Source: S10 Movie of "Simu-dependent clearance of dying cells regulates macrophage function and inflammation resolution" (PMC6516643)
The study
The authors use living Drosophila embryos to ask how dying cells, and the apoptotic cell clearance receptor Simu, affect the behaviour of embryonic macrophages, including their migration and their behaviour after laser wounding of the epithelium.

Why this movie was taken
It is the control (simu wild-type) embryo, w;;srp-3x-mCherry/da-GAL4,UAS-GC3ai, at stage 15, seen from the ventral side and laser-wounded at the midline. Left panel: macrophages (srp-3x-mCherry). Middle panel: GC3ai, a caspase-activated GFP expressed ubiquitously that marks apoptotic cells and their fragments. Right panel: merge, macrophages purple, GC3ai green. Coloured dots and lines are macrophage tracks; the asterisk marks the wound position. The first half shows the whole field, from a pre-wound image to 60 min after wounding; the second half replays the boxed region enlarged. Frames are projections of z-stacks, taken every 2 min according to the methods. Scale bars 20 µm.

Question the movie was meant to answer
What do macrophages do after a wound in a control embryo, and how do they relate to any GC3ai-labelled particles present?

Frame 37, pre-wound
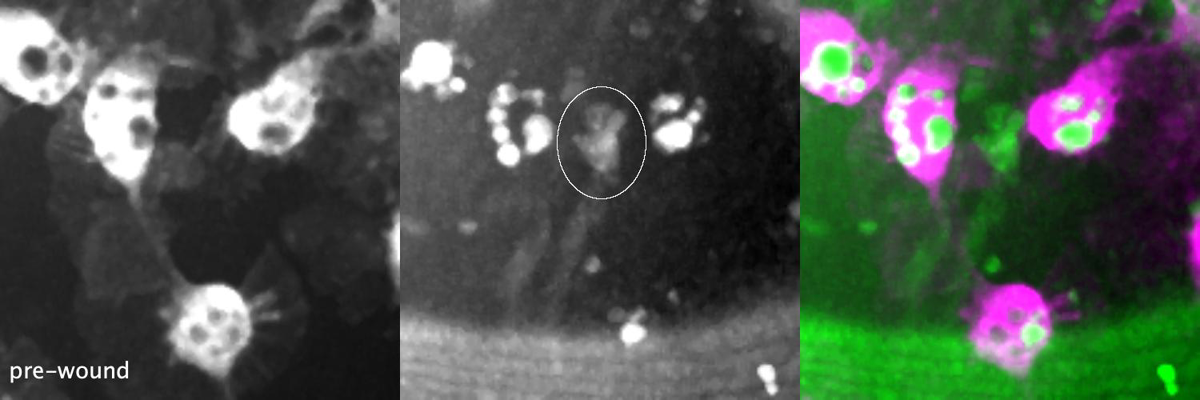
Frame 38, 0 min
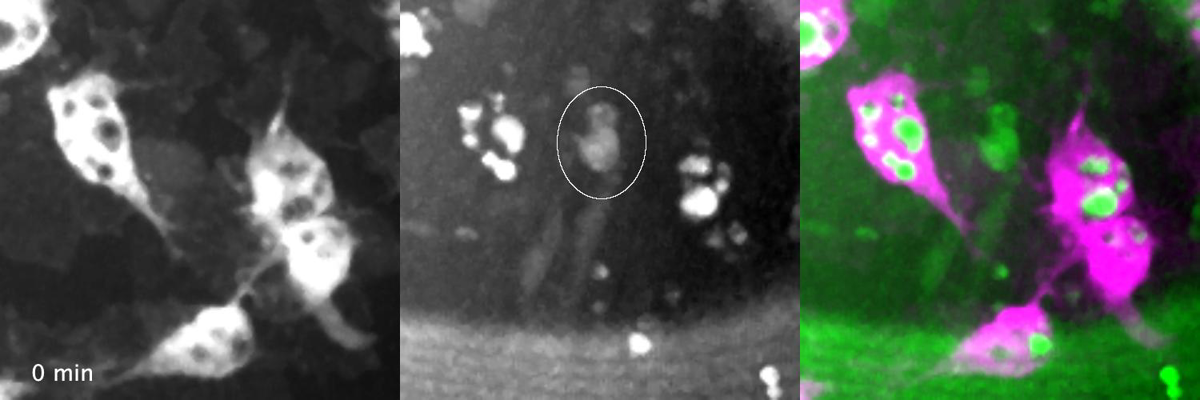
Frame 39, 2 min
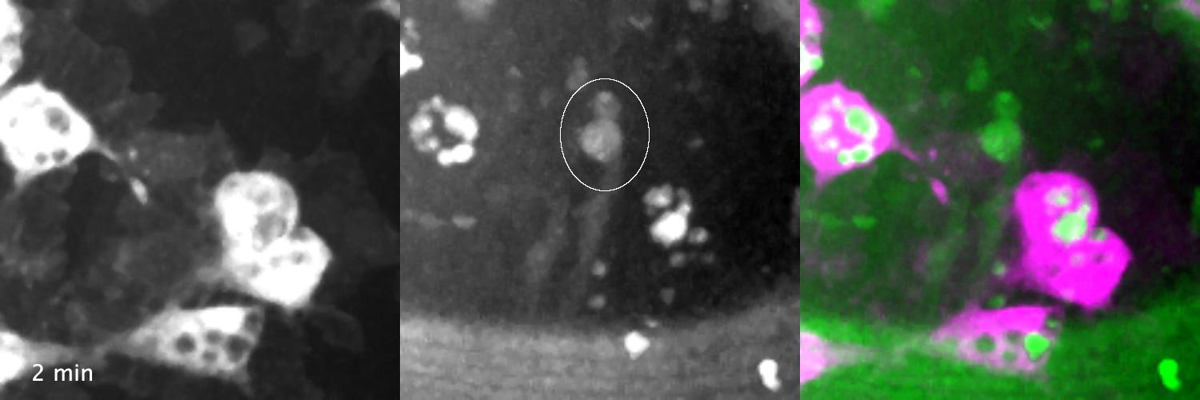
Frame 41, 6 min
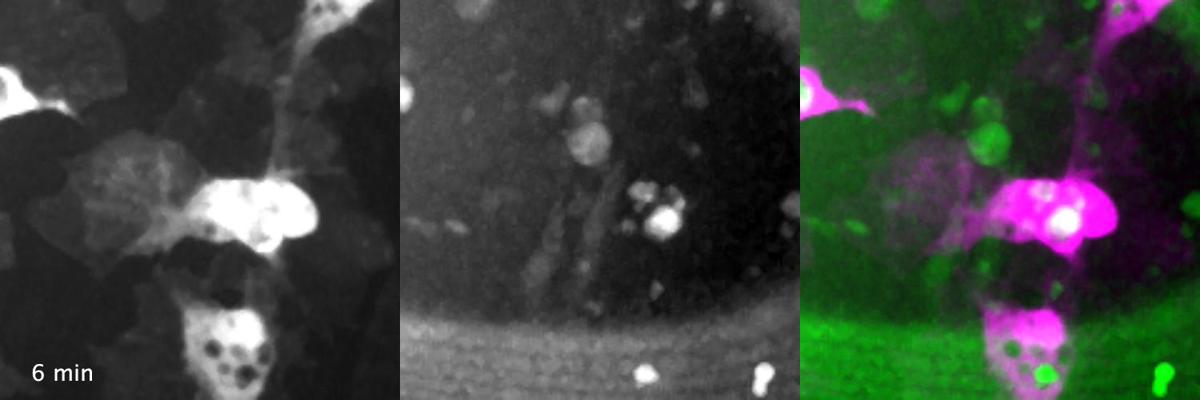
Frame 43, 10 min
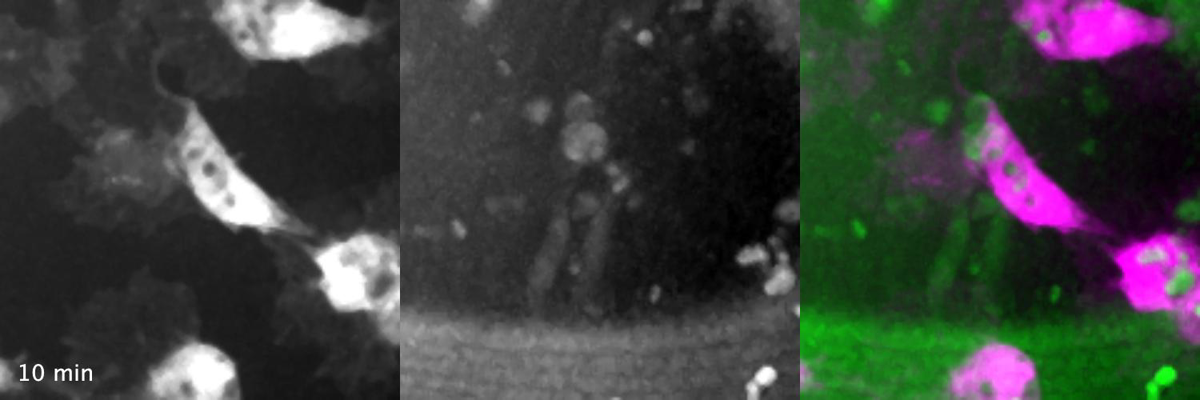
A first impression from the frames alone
A full GC3ai cargo set seems to change host, or two cells swap identity, while two macrophages overlap. Seen: before wounding and at 0-2 min, the large bright GC3ai body and its smaller companions sit in the macrophage closer to the wound and corpse. The partner holds only small, weak ones. By 6 min the two bodies cannot be separated. At 10 min the cell on the wound side has only small vacuoles, and the cell away from the wound holds the large load. The authors' white track starts on the loaded cell but ends on the lightly loaded spindle that reaches the wound. The yellow track starts on the partner and ends on the loaded cell that stays behind. Taken literally, the tracks mean cargo passed between cells, or the cells briefly fused. Inference: the simpler reading is that the cells crawled past each other and the tracks were exchanged, because several phagosomes moved together. Either answer matters. Transfer would be an unexpected way to share corpse burden. A swap would reverse which cell, loaded or unloaded, was recruited, and my earlier notes assumed a swap without saying so.

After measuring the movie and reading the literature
Two macrophages probably passed and their tracks swapped
In one pair of fly immune cells, the hand-drawn tracks and the dead-cell pieces inside the cells disagree after the cells overlap, most probably because the cells passed each other and their track labels were exchanged, though the images cannot prove it.

The limits come first. This is one event in one pair of cells, and the tests that would settle it (depth planes, faster frames, separately coloured hosts) cannot be run on these files. Three other movies gave no usable crossing.

What is seen: a macrophage loaded with one large bright piece of dead cell and several companions meets a partner carrying weak pieces. The authors' white track starts on the loaded cell and yellow on the partner. At 10 min white is on a lightly loaded spindle heading for the wound and yellow on the large-cargo cell. The first reader's mismatch is real in both halves of the movie.

Did the cargo move, or the label? Through 8 min the large piece keeps a steady brightness relative to a stationary corpse, 1.99-2.15. Weak pieces lie to its lower right at 0 and 2 min; one lies on its wound side at 4 and 6 min. This fits the partner crawling past while the labels, placed by hand on flattened images, were exchanged.

Several measurements do not fit as neatly. At 10 min the large piece has lost 43% of its signal in 2 min while the corpse lost 23%, and it has moved 15 um, rare among 492 track steps (0.6% are 14 um or more). The spindle's total green signal is about twice the partner's, perhaps because the corpse overlaps it in projection. In its favour, the spindle has no bright pixels, whereas the other cell has 647. The 8-min weak piece is faint, and that link is unreliable. Cell brightness does not identify the cells, and shape matching is nearly as high for the corpse.

I therefore lower the track swap from 93% to 85% for this pair. Whole or partial cargo hand-over remains possible but was not seen. Whether the partner passed above or below, and why the labels changed, is untested. Two other loaded neighbours touched without visible exchange, by eye.

Fig 7a publishes these tracks without comment; S4 and S1 Figs and the retrieved text do not mention the event. The responder count should not change, since both cells were present at 0 min and one arrived. If the swap is right, the lightly loaded cell arrived; one pair cannot link load to recruitment, and published fly work finds comparable recruitment of heavily burdened macrophages. Phagosome hand-over is known in infected zebrafish. What remains is a probable tracking correction.

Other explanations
1. Reciprocal cargo exchange with correct tracks (about 4%). For: tracks; contact; tether at 10-12 min; spindle total above partner total. Against: needs the bright and weak sets to go opposite ways within minutes; bright set steady to 8 min.
2. Swap plus hand-over of a few small bodies (about 6%). For: spindle total; small bodies are hidden by bright ones at 4-8 min. Against: nothing decisive; no hand-over seen.
3. Fusion and re-separation (about 2%). For: no boundary at 6 min. Against: saturated overlapping projections look the same.
4. A third cell is mistaken for the loaded cell at 10 min (about 3%). For: 15 um step and 43% signal drop. Against: no other bright set in view; shape match 0.79 against decoys of 0.35-0.70 at that frame; authors also make this link.
5. Splice or display artefact: rejected; both halves agree.

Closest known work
Nearest: PMC7612538 (opened at passages): same cells; corpse burden varies, heavily burdened macrophages are recruited to wounds comparably but engulf less debris. Transfer and track swaps are not in the passages read.
PMC6746390 (opened at passages): tethered phagosome transfer from neutrophils to macrophages in zebrafish fungal infection; different donor, cargo and animal.
PMC4398973 (opened at passages): hemocyte collisions, lamellar overlap and repulsion, none when a rear or static cell is hit; no cargo.
PMC13106940 (abstract in search only): identity switching is a known tracking failure.
Left as new: only a likely annotation error in one pair of tracks; no new biology.

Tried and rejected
Brightness as identity: uninformative. Cargo-shape matching: decoy too close. Connected-threshold cluster sums: merged with neighbours pre-wound and fell 3333 to 1715 from 0 to 10 min. First blob values use scale-dependent radii; replaced by fixed-radius values. Cell-total conservation: mixed. Static-spot flag: unusable, because the drawn circle on frames 38-40 is detected as spots. Same-movie control: the blue and cyan loaded cells touch at 2-6 min without visible exchange, judged by eye, 1 pair that did not pass; both sets look dimmer by 8-10 min.

